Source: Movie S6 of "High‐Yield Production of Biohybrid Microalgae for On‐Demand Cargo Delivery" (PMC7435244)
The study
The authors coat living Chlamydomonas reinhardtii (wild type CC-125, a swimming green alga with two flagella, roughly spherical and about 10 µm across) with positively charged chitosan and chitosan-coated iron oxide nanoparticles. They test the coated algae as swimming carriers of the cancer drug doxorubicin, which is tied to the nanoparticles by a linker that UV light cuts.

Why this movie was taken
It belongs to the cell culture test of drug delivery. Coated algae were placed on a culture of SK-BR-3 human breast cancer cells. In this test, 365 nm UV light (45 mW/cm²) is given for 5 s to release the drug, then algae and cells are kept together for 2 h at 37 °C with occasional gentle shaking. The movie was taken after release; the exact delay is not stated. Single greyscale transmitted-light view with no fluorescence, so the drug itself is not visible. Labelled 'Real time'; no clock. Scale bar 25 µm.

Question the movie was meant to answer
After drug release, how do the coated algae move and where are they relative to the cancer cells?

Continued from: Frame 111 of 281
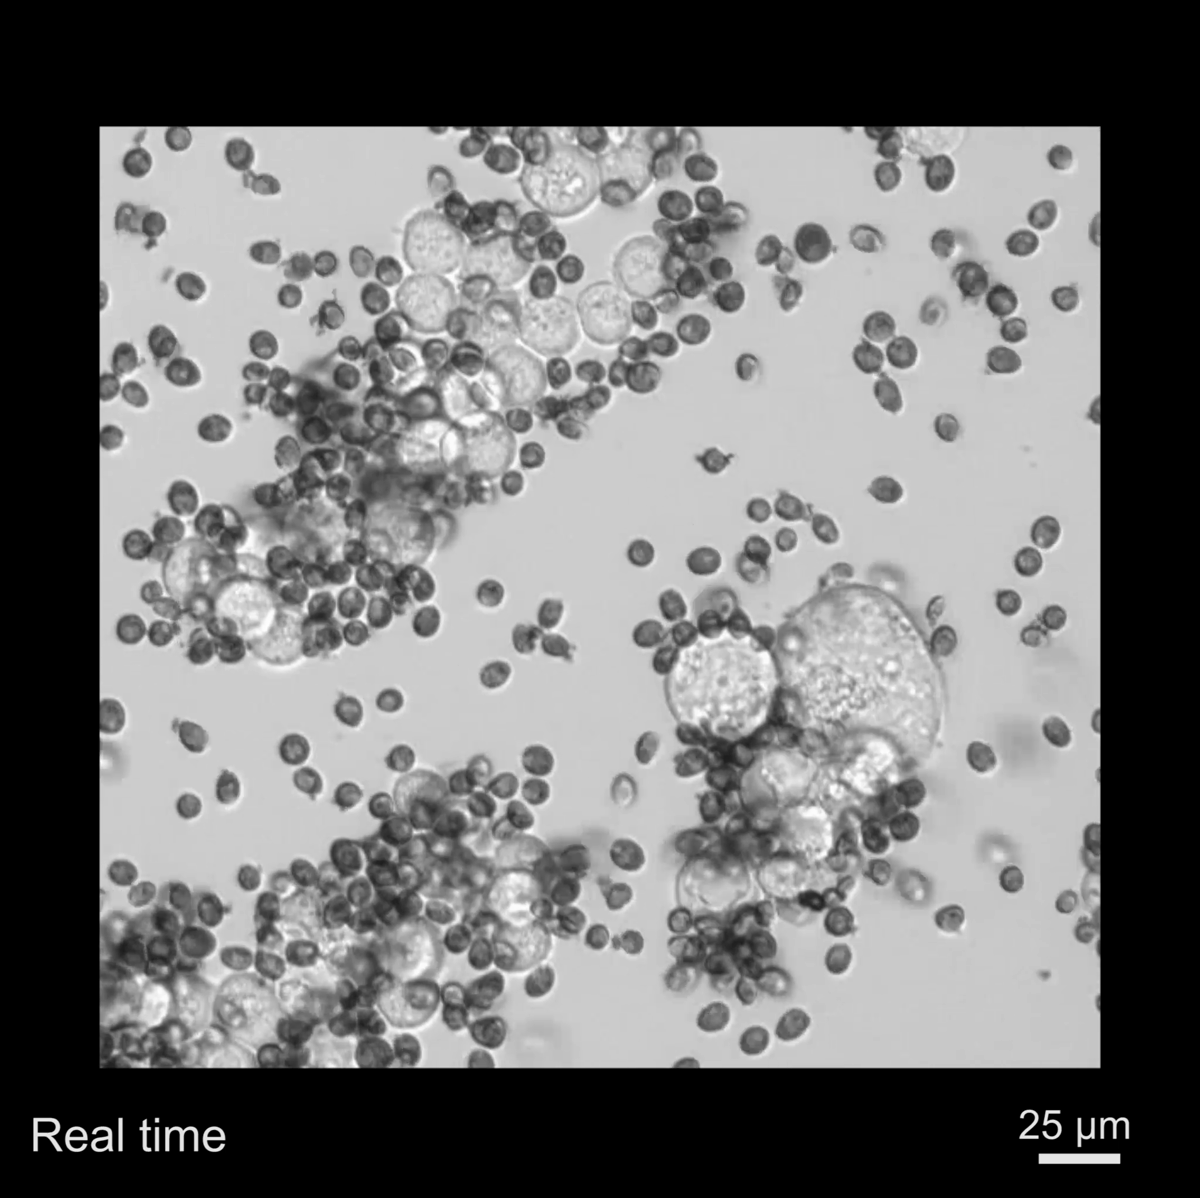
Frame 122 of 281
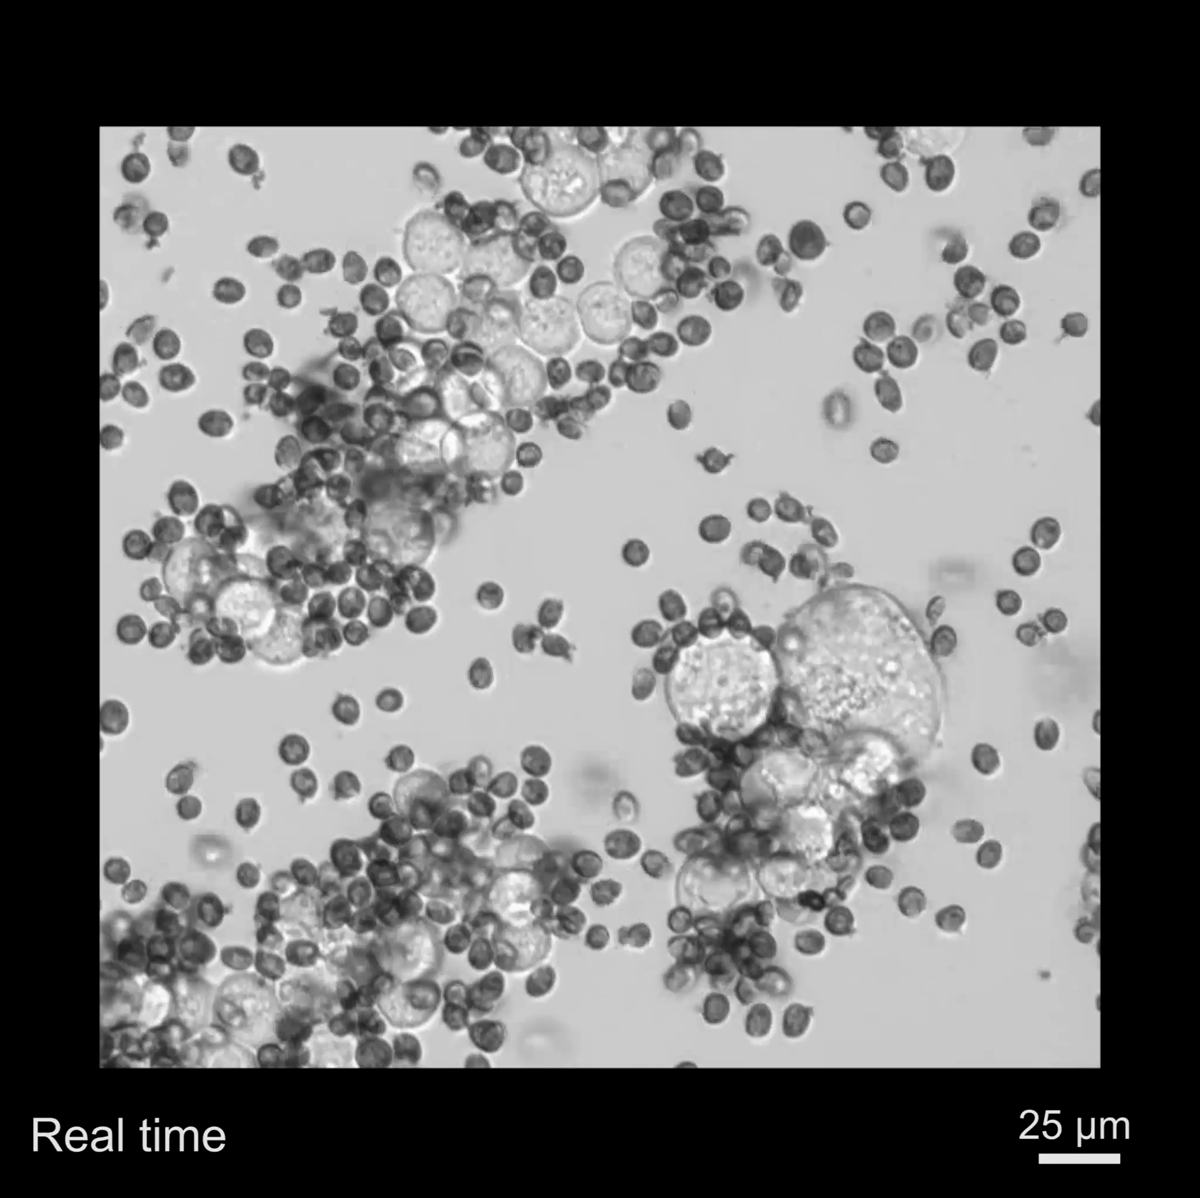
Coated algae keep swimming at a similar pace and steer as they go. In open medium, one covers about 28 µm while leaving focus, and a neighbour covers about 20 µm on a crossing course without joining it. A third travels about 25 µm along a curve, passing a motionless alga with coat-like projections, blurring and then sharpening again. This bend probably reflects three-dimensional, helical swimming or uneven flagellar thrust; a lopsided coat could contribute. Flow would not bend one path past a fixed cell.

Near the round cancer cell, a blurred alga outside the rim row moves about 12 µm away and comes into focus against another alga. A second swimmer travels about 17 µm to the giant cell's upper margin and overlaps an alga there. Another appears on the round cell's free flank, probably after swimming about 19 µm.

Thus outer visitors keep turning over around a stationary inner rim. The free group of four stays together, and the cancer cells look unchanged.

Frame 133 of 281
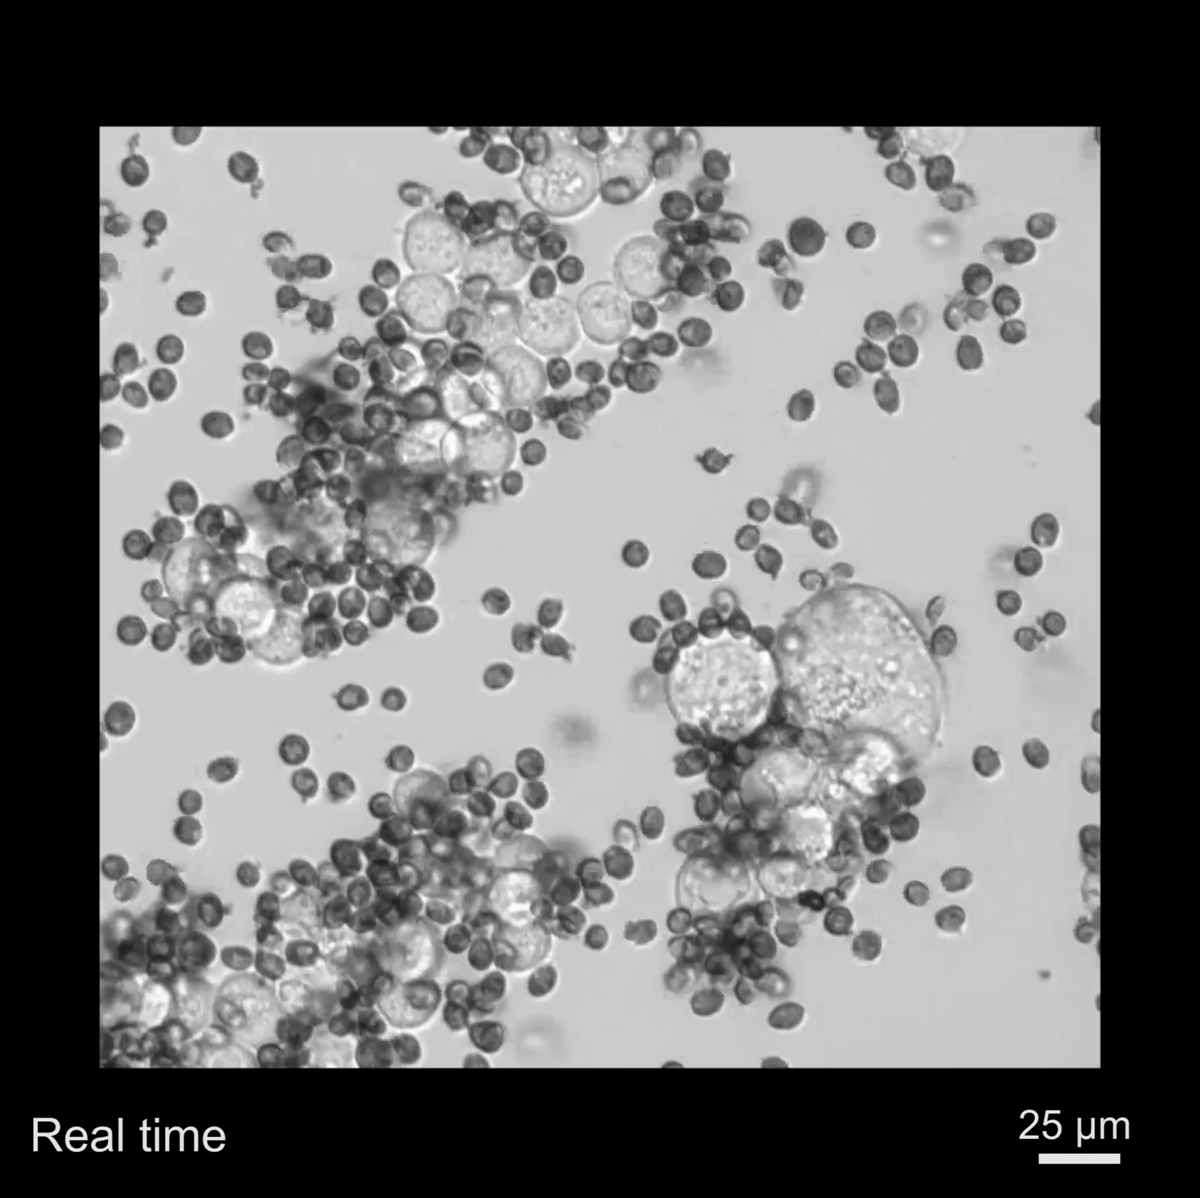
The giant cell's upper margin loses its latest visitor, so that contact was probably an overlap at different heights rather than a bond. The overlapping pair splits: a blurred alga swims about 24 µm outward, passing among other algae, while its partner sharpens and stays close to the cancer cell. The alga on the round cell's free flank behaves differently. It barely travels but goes out of focus, so it is probably climbing or sinking along the cell, not fixed to it.

Beyond the giant cell's cluster, three algae move about 24, 19 and 12 µm in broadly the same direction. A local current could contribute, but one alga among them stays put and others swim elsewhere on different headings, so flagella remain the likelier drive.

In open medium, a swimmer ends beside the free group of four; whether it is captured is untested. The inner rim row and the cancer cells show no clear change.

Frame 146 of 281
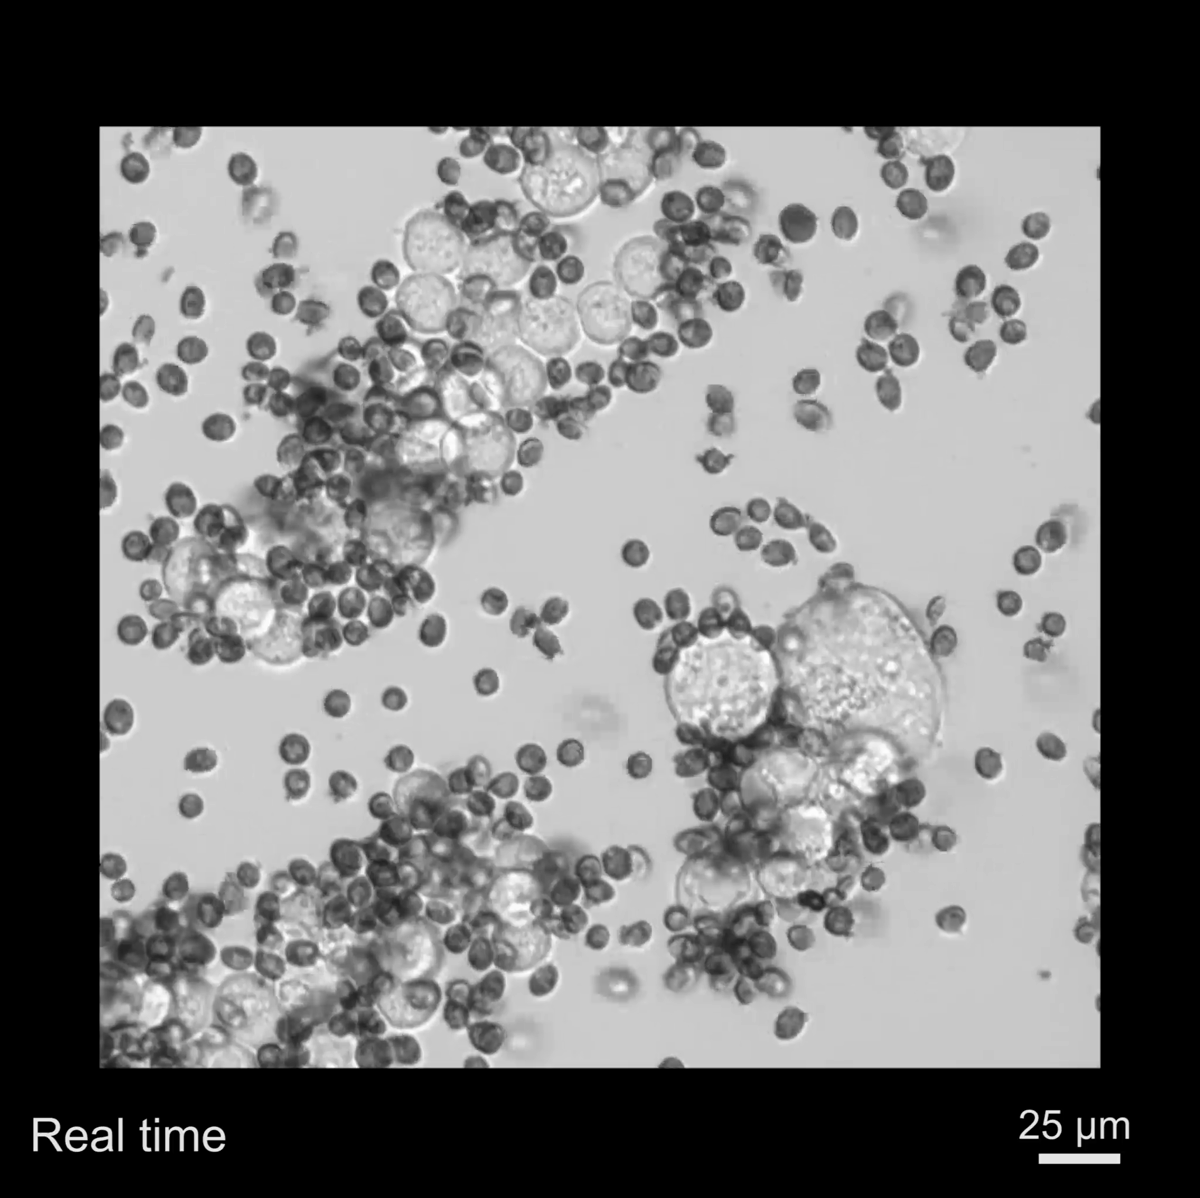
Coated algae keep changing partners, and the round cancer cell does not hold its flank visitor. That alga, still out of focus, drifts about 18 µm into open medium, slowly at first and then faster, supporting the reading that it was never fixed there. At the top of the giant cell, an alga instead creeps roughly 5 µm along the margin until it overlaps its neighbour. At the playback rate guessed earlier, this would be too fast for typical flagellar gliding (1-2 µm/s), so it is probably hindered swimming close to the surface.

Above these cells, one alga swims about 15 µm and joins a loose free group, whose members shift slightly, while a blurred alga beside that group leaves and comes into focus about 21 µm away. Two others converge, overlap and start to part, again suggesting different heights. An alga beside the free group of four also leaves, by about 12 µm, so it was not captured. The inner rim and cancer cells look unchanged.

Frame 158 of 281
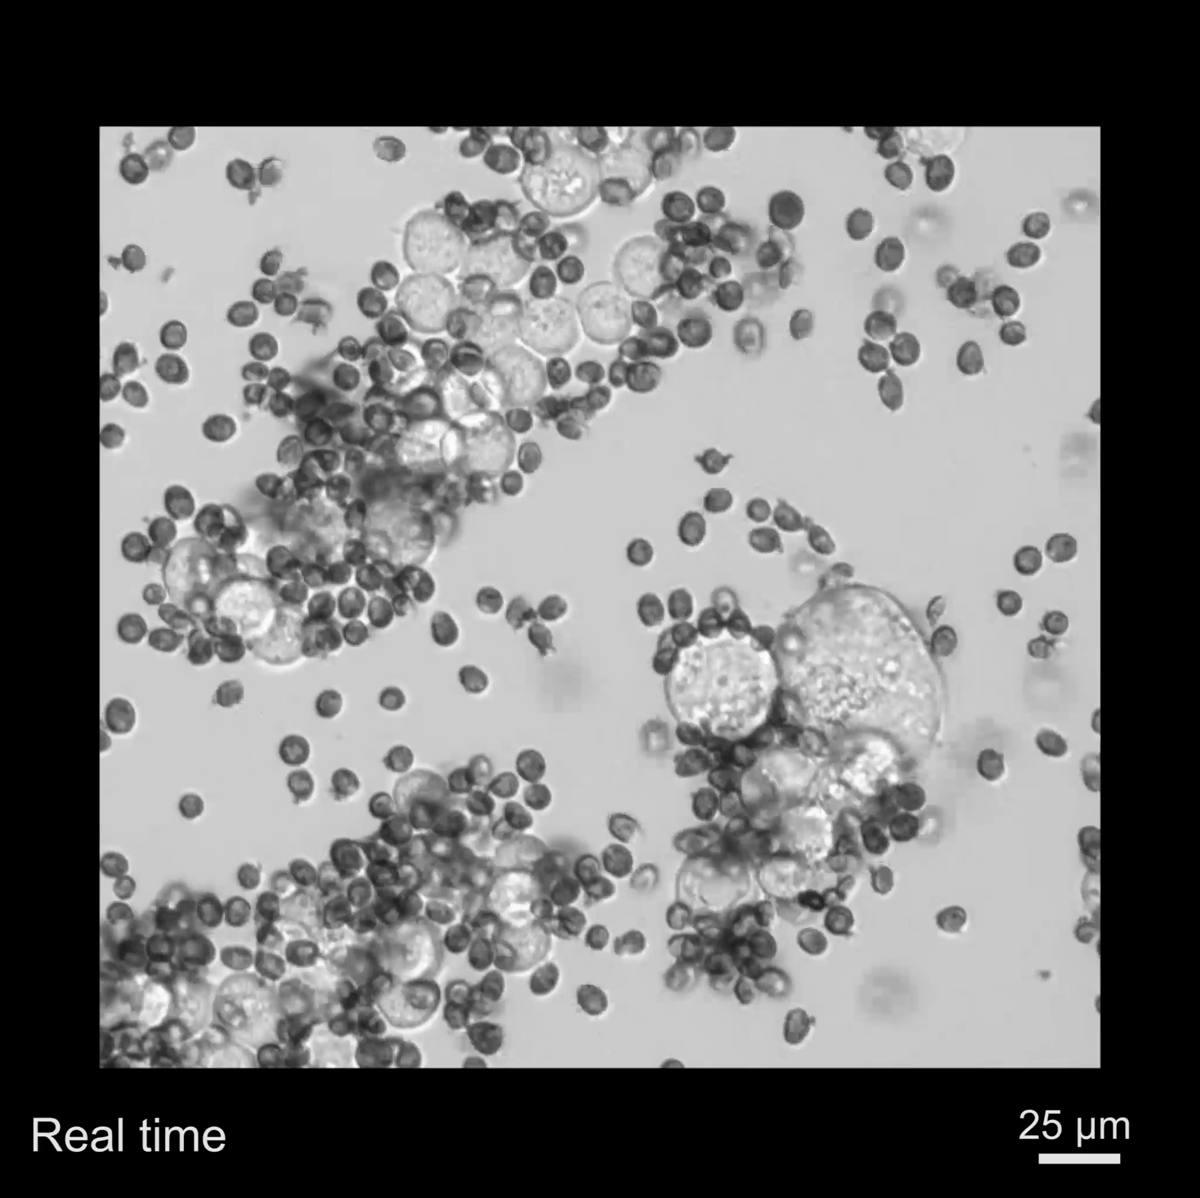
Swimming carries several coated algae back to the cancer cells, so targets also receive algae from open medium. In the gap above the round cancer cell, two close pairs break up and all four members head toward the upper cluster, covering roughly 18-35 µm. One overlaps algae at its margin by the end, and another blurs beside it. Their shared heading might reflect phototaxis or a local current. Unequal paths, a fixed alga nearby and a blurred swimmer going about 24 µm the opposite way near the giant-cell cluster favour self-propulsion, though flow could differ with depth. Nothing here shows attraction to cancer cells.

The loose free group sheds two outer members, which shift about 10 and 15 µm, so any links there were weak. The compact group of four still holds. At the giant cell's top, a blurred alga appears beside the margin, either a newcomer or the overlapped partner moving out of focus.

The inner rim stays fixed, and the cancer cells look unchanged.

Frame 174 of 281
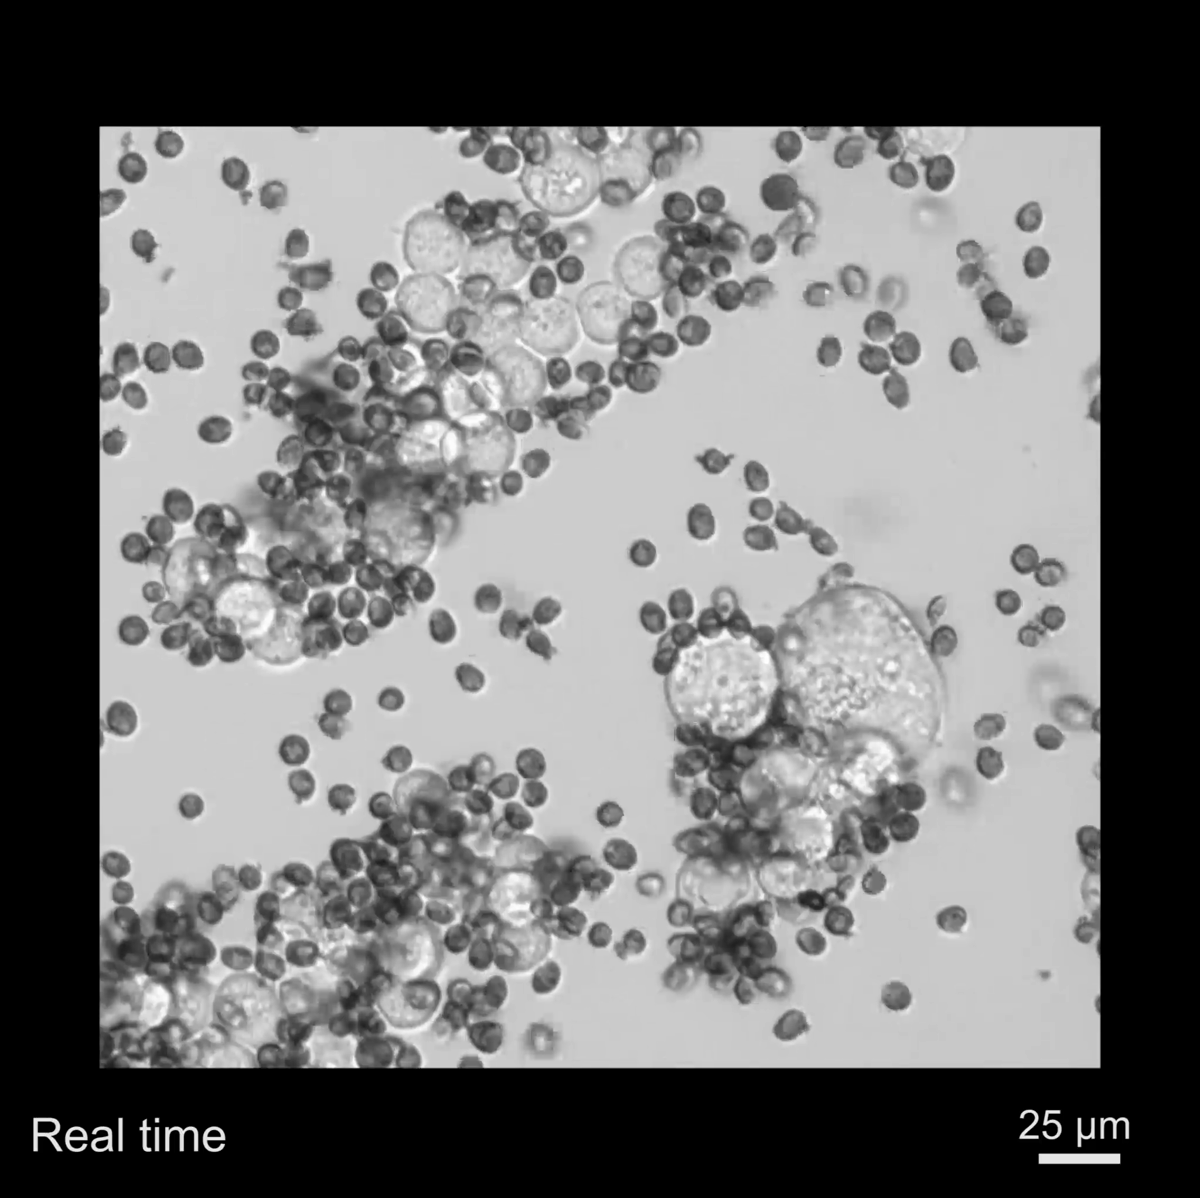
Coated algae leave the upper cluster as well as enter it, so the earlier shared heading toward it was not a lasting one-way current or phototactic drift. A blurred alga beyond its margin sharpens and moves about 15 µm inward, while at least one out-of-focus alga heads outward, covering about 20 µm. Between them, another alga travels about 10 µm, slows, then turns back about 16 µm to stop near the compact group of four. In uncoated *Chlamydomonas*, brief loss of synchrony between the two flagella causes sharp turns; that could explain this one, as could an uneven coat or a near encounter.

The blurred alga at the giant cell's top swims about 24 µm away, fading further from focus, and the one beside the round cell's lower flank also departs, so neither was held. Above the round cell, an alga brushes past one with coat-like projections, then slows beside the loose group after about 14 µm.

The inner rim and group of four persist; the cancer cells look unchanged.

